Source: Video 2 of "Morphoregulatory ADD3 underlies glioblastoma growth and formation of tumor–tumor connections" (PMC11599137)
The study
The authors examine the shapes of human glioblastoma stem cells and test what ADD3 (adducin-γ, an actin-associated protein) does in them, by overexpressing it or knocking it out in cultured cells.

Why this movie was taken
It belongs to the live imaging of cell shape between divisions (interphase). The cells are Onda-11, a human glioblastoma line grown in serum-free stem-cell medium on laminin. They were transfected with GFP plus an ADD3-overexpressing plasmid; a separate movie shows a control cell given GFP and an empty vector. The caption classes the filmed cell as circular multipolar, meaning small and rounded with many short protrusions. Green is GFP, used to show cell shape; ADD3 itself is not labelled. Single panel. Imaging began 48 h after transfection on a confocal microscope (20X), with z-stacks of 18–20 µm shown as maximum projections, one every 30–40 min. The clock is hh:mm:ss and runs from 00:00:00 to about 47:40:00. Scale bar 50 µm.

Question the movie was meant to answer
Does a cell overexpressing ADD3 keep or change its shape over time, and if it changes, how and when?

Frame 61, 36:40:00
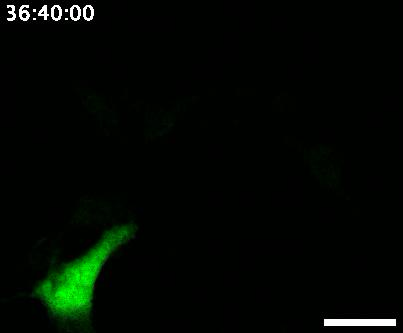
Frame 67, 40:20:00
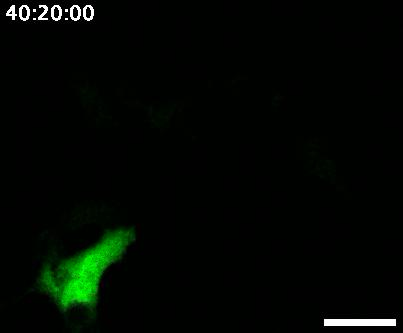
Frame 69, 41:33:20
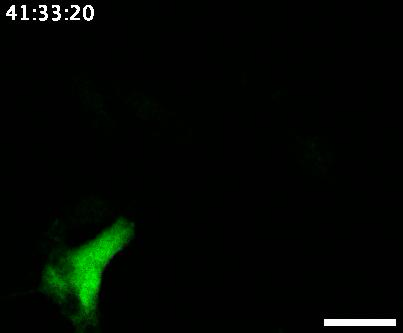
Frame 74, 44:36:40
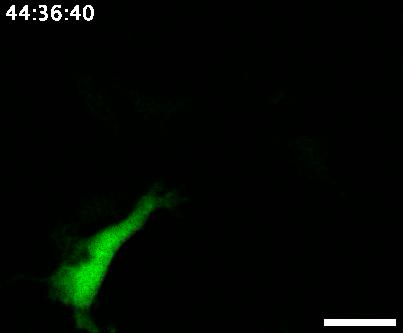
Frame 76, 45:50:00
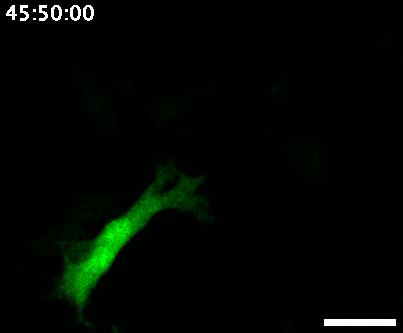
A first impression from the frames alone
An existing arm fills and widens for hours before it elongates and branches. Frames show the thin shaft filling from the body outward from about 34:50 and widening to roughly 17 µm by 40:20, while the tip slips back and then stays nearly still. Clear advance starts only after about 42 h, and the end splits from 44:36. In the usual picture of process outgrowth, the tip leads and the shaft consolidates behind it. Here loading comes first. Inference: body contraction may push cytoplasm, microtubules or organelles into the arm and so prepare a stalled tip to advance, with extra ADD3 perhaps stabilising the cortex of the filled shaft. A plain volume shift followed by unrelated outgrowth is also possible.

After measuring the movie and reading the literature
A stalled cell arm fattens, then grows
In one brain-tumour cell given extra ADD3, a thin arm whose tip had stalled for many hours became nearly three times wider while its tip slipped back, and only about five hours later did the tip advance, split and the cell body follow; the order resembles known behaviour of young neurons, and its cause was not tested.

This rests on one arm of one cell. No label for nucleus, actin or microtubules exists and no perturbation was made, so cause is untested.

The cell begins rounded, with several thin arms. The north-east arm grew out early as a thin process, faded from view around frame 27, was back at frame 29 and then stood nearly still for many hours. In frames 44-56 it was 5-6 µm wide. From about frame 58 (34:50) it brightened and widened, reaching 14-16 µm by frames 66-68, roughly 40 h. Meanwhile its tip slipped back about 12 µm and held still. Advance began at frame 70 (42:10), speeded up at frame 74 (44:37), and the end split there. The first reader's order and times are right. Faint neighbours did not brighten, the arm was not saturated, and strong display gain shows no lamella ahead of the tip.

Some measurements go against the stronger wording. Half-rise times along the shaft differ by one frame at most, and the far end was wide early, so filling from the body outward is barely resolved. The retreat appears at a low threshold and by eye, but a higher threshold reads the brightening end as a small outward shift. Arm signal first rose without the body dimming, so transfer of cytoplasm is not proven.

The bright body mass steps toward the arm just before the tip advances, pauses, then travels along it in frames 74-81, leaving a thin tail. The simplest reading is a rounded cell switching to directed movement through an existing arm. Body arrival alone does not explain the restart, because most body travel comes later.

No other movie shows the full order. In Video 4 an arm fills, its tip retreats, springs out and flares, but the arm empties again. In Video 5 arms extend tip-first, and later arms thicken as the body returns, with little tip advance. Thus 1 of 3 filling episodes gave lasting growth, and filling is not required for growth. The two controls showed no such event on sampled frames but offered few comparable arms. Nothing ties the order to ADD3.

The source paper reports the elongation and prints two stills of this cell, without the sequence. In young neurons, actin waves widen a shaft before a growth spurt, and a related wave first retracts neurites. What remains new is a slow, single example in a tumour cell, worth counting in labelled control and ADD3 cells.

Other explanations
(1) Volume shift and outgrowth unrelated in cause, about 20%. For: one cell, a lag of about 5 h, filling without lasting growth in 2 of 3 episodes, tip-first growth elsewhere. Against: same arm and direction, and the body follows.
(2) Actin-wave-like loading, in which shaft widening admits microtubules and cargo and starts a tip growth spurt, about 13%. For: slip-back, widening, then spurt is published in neurons, and Video 4 has a small partial match. Against: widening lasts hours over the whole arm instead of a packet moving 2-3 µm/min; frames are too sparse to see such packets; no actin label.
(3) Passive thickening from shortening or slack, about 4% as a sole cause. For: about 12 µm retreat. Against: conserved volume would give only about 15% extra width (inference), measured nearly threefold.
(4) Gain, focus or projection artefact, about 3%. For: maximum projection; early arm gain not matched by body loss. Against: half-maximum widths, unchanged neighbours, coherent over about 10 frames.

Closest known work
Nearest: PMC4805541 (opened): in multipolar hippocampal neurons, actin waves widen the neurite shaft and increase its volume, admit microtubules, and lead to a tip growth spurt; it cites Bradke and Dotti 1997 (not opened) that bulk cytoplasmic flow precedes axon specification. Same: an existing process widens before its tip advances. Different: neurons, minutes, travelling wave, labelled mechanism. Left as new: the cell type and the scale of hours, in one arm.
PMC13538037 (opened): a soma-initiated actin wave retracts neurites, then the receiving neurite extends. Same: retreat before growth. Different: neurons, oscillatory, labelled.
PMC5532600 (opened): dilation of the proximal leading process precedes nuclear movement. Same: swelling before body travel. Different: proximal only, described as neuron-specific.
PMC3522601 (opened): cultured Schwann cells on laminin switch between multipolar and bipolar forms and the leading front pulls the soma. Same: glial shape switch with soma following. Different: no widening-first order in passages read.
PMC11790904 (abstract opening only): leading-process extension raises membrane tension and triggers soma translocation, the opposite order.
PMC3972233 (abstract opening only): oscillating nuclear or whole-cell movement in C6 and U87 glioma cells.
PMC11599137 (opened): the source.

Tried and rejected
Tip tracking in a check was invalid (clock text taken as the largest object) and was replaced by; the tip in a check is noisy before frame 58. A bright dot tried as a drift marker was not reliably one object, so stage drift was not measured. Gain change rejected from faint neighbours; an advancing lamella not seen at gain 10, within the limits of cytoplasmic GFP. Passive shortening rejected as sole cause by the size of widening. 'Outward filling' reduced to weakly resolved. Conserved transfer from the body not supported by early intensity sums. Repeat as a rule rejected: 1 of 3 filling episodes gave lasting growth.

